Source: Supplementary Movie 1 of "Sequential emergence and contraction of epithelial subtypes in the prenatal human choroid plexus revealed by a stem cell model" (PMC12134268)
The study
The authors grow human pluripotent stem cells as a monolayer, apply neural induction medium and then BMP4, and obtain islands of derived choroid plexus epithelial cells (dCPECs) among other neural cells. They follow these cells over weeks in culture by staining, live imaging and single-cell RNA sequencing, and compare them with human tissue.

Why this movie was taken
It is part of the live description of cilia on dCPECs. A living culture 42 days in vitro is filmed by differential interference contrast (DIC) with a 60x objective; there is no fluorescent marker. Focus is on the crater-like edge of one dCPEC island, where cilia can be seen in profile on the apical cell surfaces, which face the medium. No drug treatment is mentioned; the cell line is not stated for this movie (H1 embryonic stem cells are the main line). Single panel, no clock or scale bar. The methods give acquisition at 200 frames per second; playback is labelled 1x.

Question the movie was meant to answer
What do the cilia at the island edge do over time, and do they differ from one another?

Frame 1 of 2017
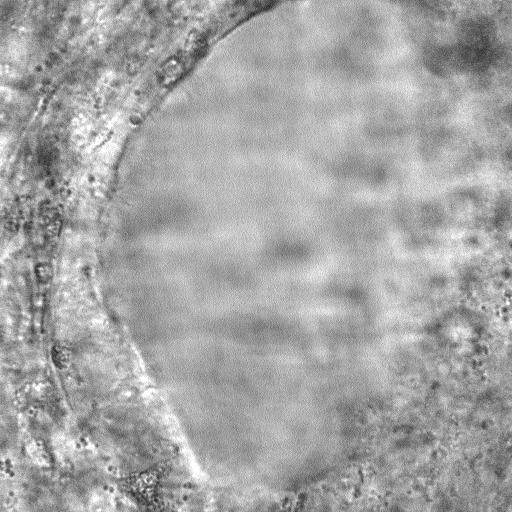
The dCPECs form an epithelial wall around the crater, with their apical surfaces turned toward a medium-filled hollow and their granular, vesicle-rich cytoplasm behind. In the body, choroid plexus epithelium secretes cerebrospinal fluid: apical ion transporters, notably the Na⁺/K⁺-ATPase, drive salt and water across cells sealed by tight junctions. These cells also carry apical cilia, often in tufts. Work in other animals shows that choroid plexus cilia vary in axoneme structure and that their motility can be transient during development, so they may serve sensing, local fluid movement or both. An actively beating cilium bends because axonemal dyneins use ATP to slide neighbouring microtubule doublets; one without working dynein arms can only be swayed by flow or thermal motion. Filming at 200 frames per second should sample a beat of several cycles per second many times, so it can separate rhythmic beating from passive drift and compare neighbouring cilia.

At this moment the epithelium looks intact, with a smooth, continuous apical border curving around the hollow. Faint, fine texture just off the middle of that border may be cilia in profile, but I cannot resolve individual shafts, and a single frame cannot show whether any are beating. The granular tissue across the hollow probably lies partly out of focus.

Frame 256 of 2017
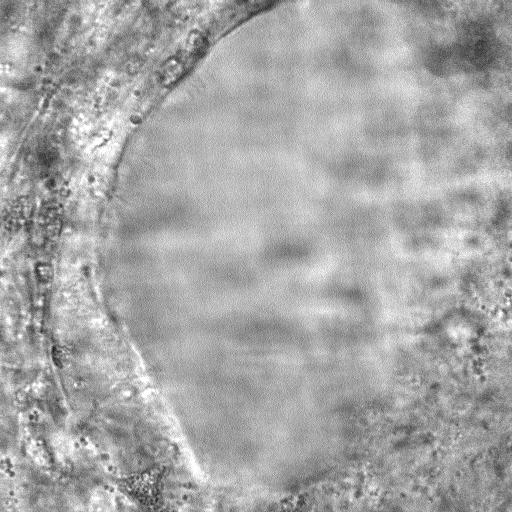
The dCPEC apical border already carries cilia that behave in two ways. Midway along the wall, several fine shafts fan into the medium from one patch and keep nearly the same pose over this interval, about 1.3 s if every frame acquired at 200 per second was kept. Shafts beside the cell with the large round vesicles also stay put. Elsewhere the medium just off the apical membrane flickers from one 20 ms step to the next. This fast change is about 3.7 times that of cell-free medium where the wall begins its straight stretch, but only about 1.5 times beside the vesicle-rich cell. Such local, very fast change fits cilia that bend actively, probably by dynein; a shared flow or stage vibration should move neighbours alike. I cannot follow a full stroke, so the beat itself is inferred.

Flickering patches also lie across the hollow, probably cilia on its floor or far side seen out of focus. The wall holds its shape, which fits junctions and cortical actin that remodel over minutes to hours.

Behind the border, one thin, dark filament becomes more wavy without leaving its place. It could be a mitochondrion, or a cilium lying over the cell.

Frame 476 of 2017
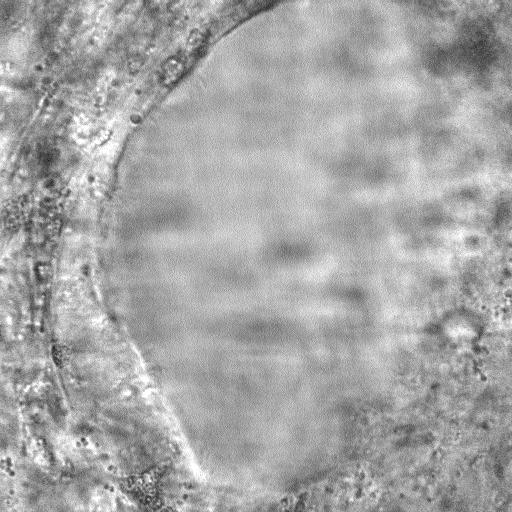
The dCPEC wall again holds its shape for about 1.1 s at the acquisition rate, so no contraction or cell rearrangement is visible on this timescale. The shafts beside the vesicle-rich cell stay rooted at the same stretch of apical membrane and become somewhat more distinct partway through. They keep recognisable poses for a large fraction of a second, as expected of stiff, slowly tilting cilia, each held at its base by a basal body. The shafts midway along the wall also stay in view, at steady contrast.

Other cilia on the same border move far faster. Where the wall begins its straight stretch, the medium beside the membrane changes between 20 ms steps about 3.9 times as much as cell-free medium, against 1.6 times beside the vesicle-rich cell. Neighbouring cilia therefore differ in how fast they move. Dynein-driven bending is the likely cause of the fast movement, but I cannot follow one shaft through a full bend and return.

The filament behind the border shows no fast bending. It shifts slowly, as the granules around it do, which favours a mitochondrion or an immotile cilium over a beating one.

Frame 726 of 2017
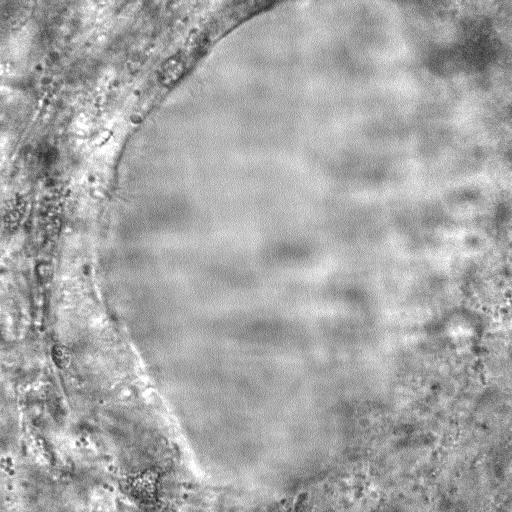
The dCPEC cilia midway along the wall stay visible throughout, fanning into the medium from one small patch of apical membrane at steady contrast. Their most distinct shaft changes its angle between views while its base stays fixed, as a docked axoneme would when it tilts. Shafts this closely grouped suggest a multiciliated cell, whose many basal bodies dock together under the apical membrane, although neighbouring cells could overlap in this view.

Slightly further along the border, toward the large-vesicle cell, short curved shafts take up different poses in successive 20 ms steps. Fast change there rises to about 3.3 times that of cell-free medium, and to about 4.4 times where the wall begins its straight stretch, but stays near 1.6 beside the vesicle-rich cell. Existing shafts must be bending, because cilia cannot grow in this time. A cell-by-cell difference in active dynein would explain why close neighbours move at such different rates, but nothing in the movie reports dynein itself.

The wall does not move, so the epithelium gives the cilia a steady anchor. The filament behind the border changes outline only slowly.

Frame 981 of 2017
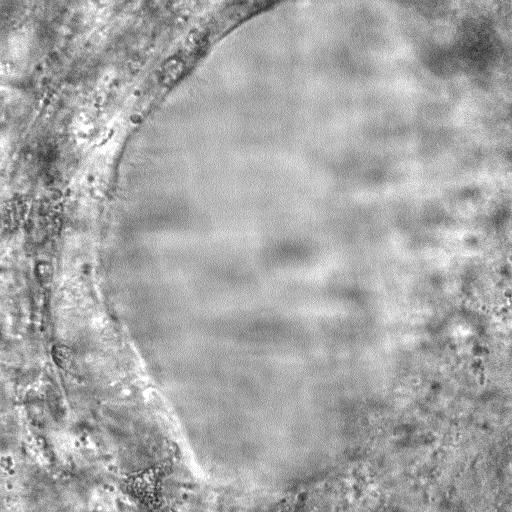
The tuft midway along the dCPEC wall keeps its place and most of its pose for about 1.3 s at the acquisition rate. One dark shaft points into the medium at almost the same angle throughout, with fainter shafts beside it, so these cilia tilt slowly or stand nearly still while their basal bodies stay docked. Single views show them more or less clearly, but their averaged contrast does not fall.

Other cilia on the same border remain fast. Fast change is about 2.8 times that of cell-free medium in the stretch between the tuft and the large-vesicle cell, and about 3.8 times where the wall begins its straight stretch. The tuft itself reaches only about 1.9. This contrast within one epithelium argues against flow or vibration that would sway all cilia together, and favours shafts that differ in their own motor activity or stiffness. Views 20 ms apart give no frequency or waveform.

The filament behind the border looks wavy but stays in place, moving no faster than the granules around it. The epithelium shows no directed movement.

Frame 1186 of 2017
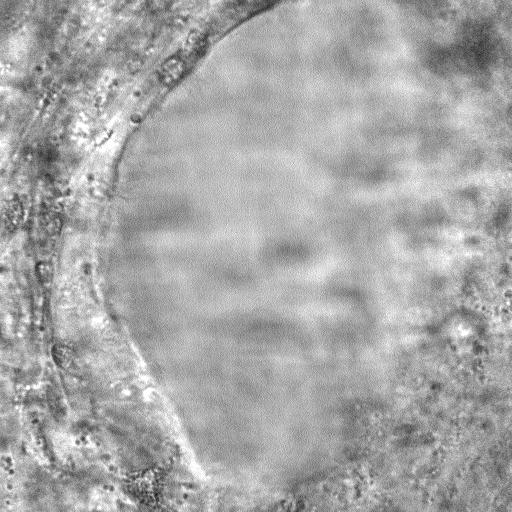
The dCPEC cilia speed up along the stretch of apical membrane just beyond the tuft, toward the large-vesicle cell. Fast change close to the tuft rises from about 2.1 to 2.7 times that of cell-free medium over this roughly 1.0 s at the acquisition rate, while the cilia where the wall begins its straight stretch stay near 3.9. A modest, local rise fits either more active bending or more shafts lying in the focal plane. It is not a change shared by the whole border.

The tuft midway along the wall stays in view at steady contrast, still rooted at its patch. It is now dominated by one distinct shaft, which points into the medium with little change of angle. Its slow behaviour beside fast neighbours suggests that cilia on this border do not share one state of motility.

The filament behind the border changes from wavy to a straighter, kinked outline without leaving its place. Nearby granules shift on the same slow timescale, so passive jostling in the cytoplasm explains it without a beat. The wall otherwise stays put.

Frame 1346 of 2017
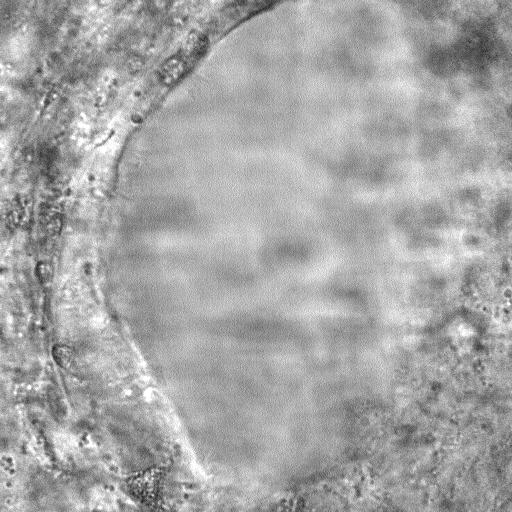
The dCPEC cilia keep their separate habits over about 0.8 s at the acquisition rate. The stretch of border between the tuft and the large-vesicle cell stays lively, with fast change about 3.1 times that of cell-free medium, and the cilia where the wall begins its straight stretch hold near 3.9. Probably dynein keeps these shafts bending, but no regular rhythm stands out in views 20 ms apart.

The tuft midway along the wall stays rooted and visible. One distinct shaft persists at nearly the same angle, with only faint companions, and its contrast barely changes. The shafts beside the vesicle-rich cell are again the slowest, near 1.6 times the cell-free medium.

The filament behind the border goes from kinked to a smoother, gently curved line without leaving its place. It reshapes over tenths of a second and shows no rapid bending, so a mitochondrion or an immotile cilium remains more likely than a motile cilium. The epithelium shows no directed movement.

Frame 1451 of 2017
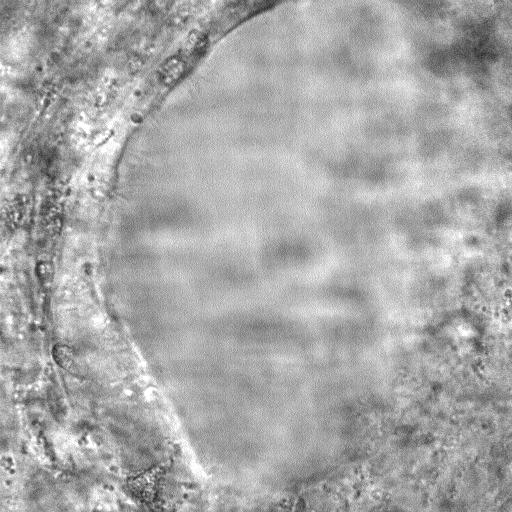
The dCPEC cilia just beyond the tuft, toward the large-vesicle cell, move more strongly in this interval of about 0.5 s at the acquisition rate. Short shafts appear in new positions from one 20 ms step to the next, and fast change there reaches about 3.8 times that of cell-free medium. This fits docked axonemes bending quickly through the focal plane, probably by dynein. The rise is modest against the usual variation of this patch, and where the wall begins its straight stretch the cilia are slightly quieter, at about 3.4. The change is therefore local.

The tuft midway along the wall keeps its distinct shaft at the same patch of membrane, with no clear loss of contrast. It remains a slow neighbour beside fast ones.

The filament behind the border stays in place and nearly straight, with no rapid bending. The epithelium shows no directed movement.

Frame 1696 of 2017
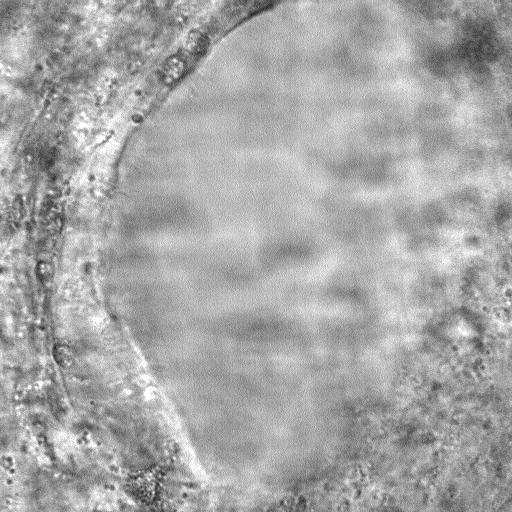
The tuft midway along the dCPEC wall becomes less distinct in this interval of roughly 1.2 s at the acquisition rate. Its contrast drops by about a fifth over the first few tenths of a second and stays low. The remaining shaft now looks thinner and more curved, although still rooted at the same patch of membrane. Cilia cannot disassemble this fast, so the shafts have probably tilted partly out of the thin focal plane. A slow creep of the whole culture could add to this, but the shafts beside the vesicle-rich cell become slightly clearer over the same period, so the change is mostly local.

The cilia between the tuft and the large-vesicle cell stay fast, with change about 3.2 times that of cell-free medium, and those where the wall begins its straight stretch remain near 3.2. The tuft falls to about 1.7. Losing sight of slow shafts thus does not mean that the fast cilia stop.

The filament behind the border alters its outline slowly but stays in place. The epithelium shows no directed movement.

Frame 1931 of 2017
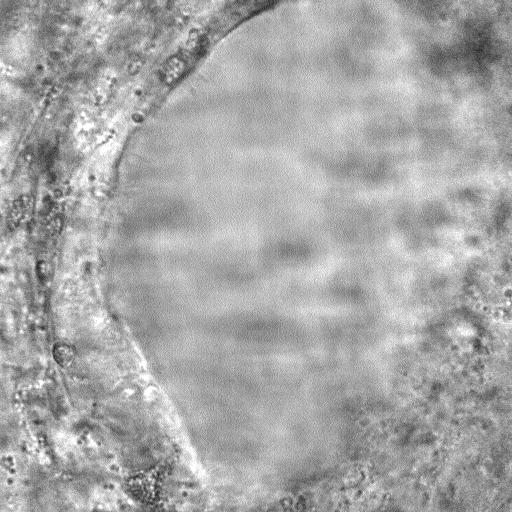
The dCPEC tuft midway along the wall stays faint but present for about 1.2 s at the acquisition rate. One or two thin, curved shafts remain tied to the same patch of apical membrane, and their contrast hardly changes. Docked axonemes that stay tilted partly out of the focal plane would look like this. The shafts beside the vesicle-rich cell remain distinct and slow, so the plane still cuts cilia elsewhere on the border.

Fast cilia continue their movement. Fast change is about 3.1 times that of cell-free medium in the stretch toward the large-vesicle cell, somewhat lower close to the tuft (about 2.5), and about 3.4 where the wall begins its straight stretch. This persistence across the border suggests sustained activity, probably dynein-driven, rather than a brief disturbance.

The filament behind the border has a wavy outline in the same place. It moves only at the slow pace of the surrounding granules, so it is not good evidence for a motile cilium. The wall shows no directed movement.

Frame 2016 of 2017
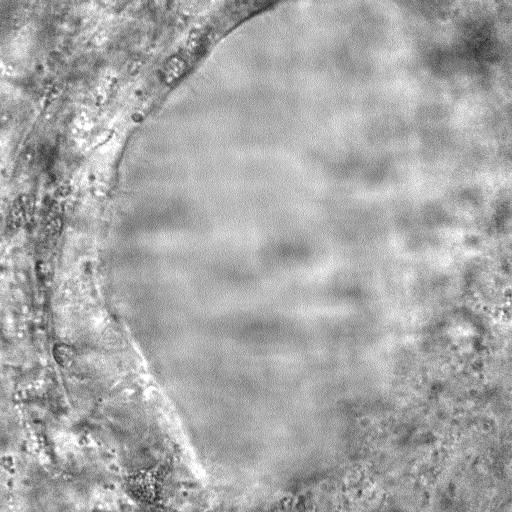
The dCPEC wall stays still over this last stretch (about 0.4 s at the acquisition rate) while its fast cilia keep moving, though less strongly in places. Fast change in the stretch between the tuft and the large-vesicle cell falls to about 2.3 times that of cell-free medium, but where the wall begins its straight stretch it holds near 3.7. The tuft midway along the wall remains faint and slow, at about 1.5, and the shafts beside the vesicle-rich cell remain visible and slow. The filament behind the border shows a smoother curve in the same place, without rapid bending.

Over the whole movie, the epithelium acts as a fixed base for cilia that differ from one another. Some shafts change pose within 20 ms, others keep a recognisable pose for a second or more, and both kinds share one border. That supports active, probably dynein-driven, movement in only some of the cilia. No regular frequency or full waveform emerges at this sampling.

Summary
The dCPECs form a steady epithelial wall whose apical membrane faces a medium-filled hollow. Cilia are rooted in that membrane, and in general basal bodies hold each shaft while axonemal dyneins, where present, bend it. Over about 10 s (2017 frames at 200 per second, if none were dropped), the wall keeps its shape and only creeps slightly with the whole field. At several patches of the border, fast cilia change pose within 20 ms throughout the movie. Other cilia are slow. A tuft midway along the wall fans into the medium from the start at steady contrast, comes to be dominated by one shaft around 5 to 7 s, then loses about a fifth of its contrast near 7.5 to 8 s (frames 1490 to 1610) and stays faint. Shafts beside the vesicle-rich cell keep similar poses throughout. Cilia cannot grow or disassemble this fast, so existing shafts bend or tilt. Dynein-driven bending is the likely cause of the fast movement, but nothing in the movie reports dynein.

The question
The movie answers much of this. Cilia at the island edge stay anchored at fixed apical sites and many move rapidly. They do differ: fast change is about 3.7 times that of cell-free medium where the wall begins its straight stretch, about 2.9 between the tuft and the large-vesicle cell, 1.9 at the tuft and 1.6 beside the vesicle-rich cell, with about 1.25 on bare border. Such differences between close neighbours argue against shared flow or vibration. In mice, choroid plexus cilia are motile only for a time around birth, with small, slow, randomly oriented beats (PMC4325912), so a mixture of fast and slow cilia is plausible here. Frequency is not answered: in views 20 ms apart no rate up to 25 per second stands out, so the movement is irregular or too fast for this sampling. A narrow 12 to 14 per second component is shared by the whole field and is vibration, not a beat. Tracking shafts in every frame could resolve frequency and waveform.

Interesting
First, a thin filament behind the border slowly reshapes without leaving its place (frames 726, 1186 and 2016). It moves no faster than the nearby cytoplasm and lacks the rapid flicker of the fast cilia, so I favour a mitochondrion or an immotile cilium, with moderate confidence. Live imaging with a mitochondrial dye and a ciliary membrane reporter would decide.

Second, active cilia form at least four separate patches along the wall, while most of its straight stretch is quiet, and more patches flicker across the hollow, probably cilia on its floor or far side. Ciliated cells could be unevenly spread, or motile cilia could occur only on some cells. I am confident of the patches but not of their cause, because one optical plane misses other cilia. Staining for ARL13B, gamma-tubulin, ZO-1 and axonemal dynein in three dimensions would test it.

Third, two or three rounded, vesicle-filled bodies sit close to the apical border and stay put for 10 s. They might be secretory or endolysosomal compartments, or dying material; confidence is low. Lysosome dyes, dextran uptake and electron microscopy would distinguish these.

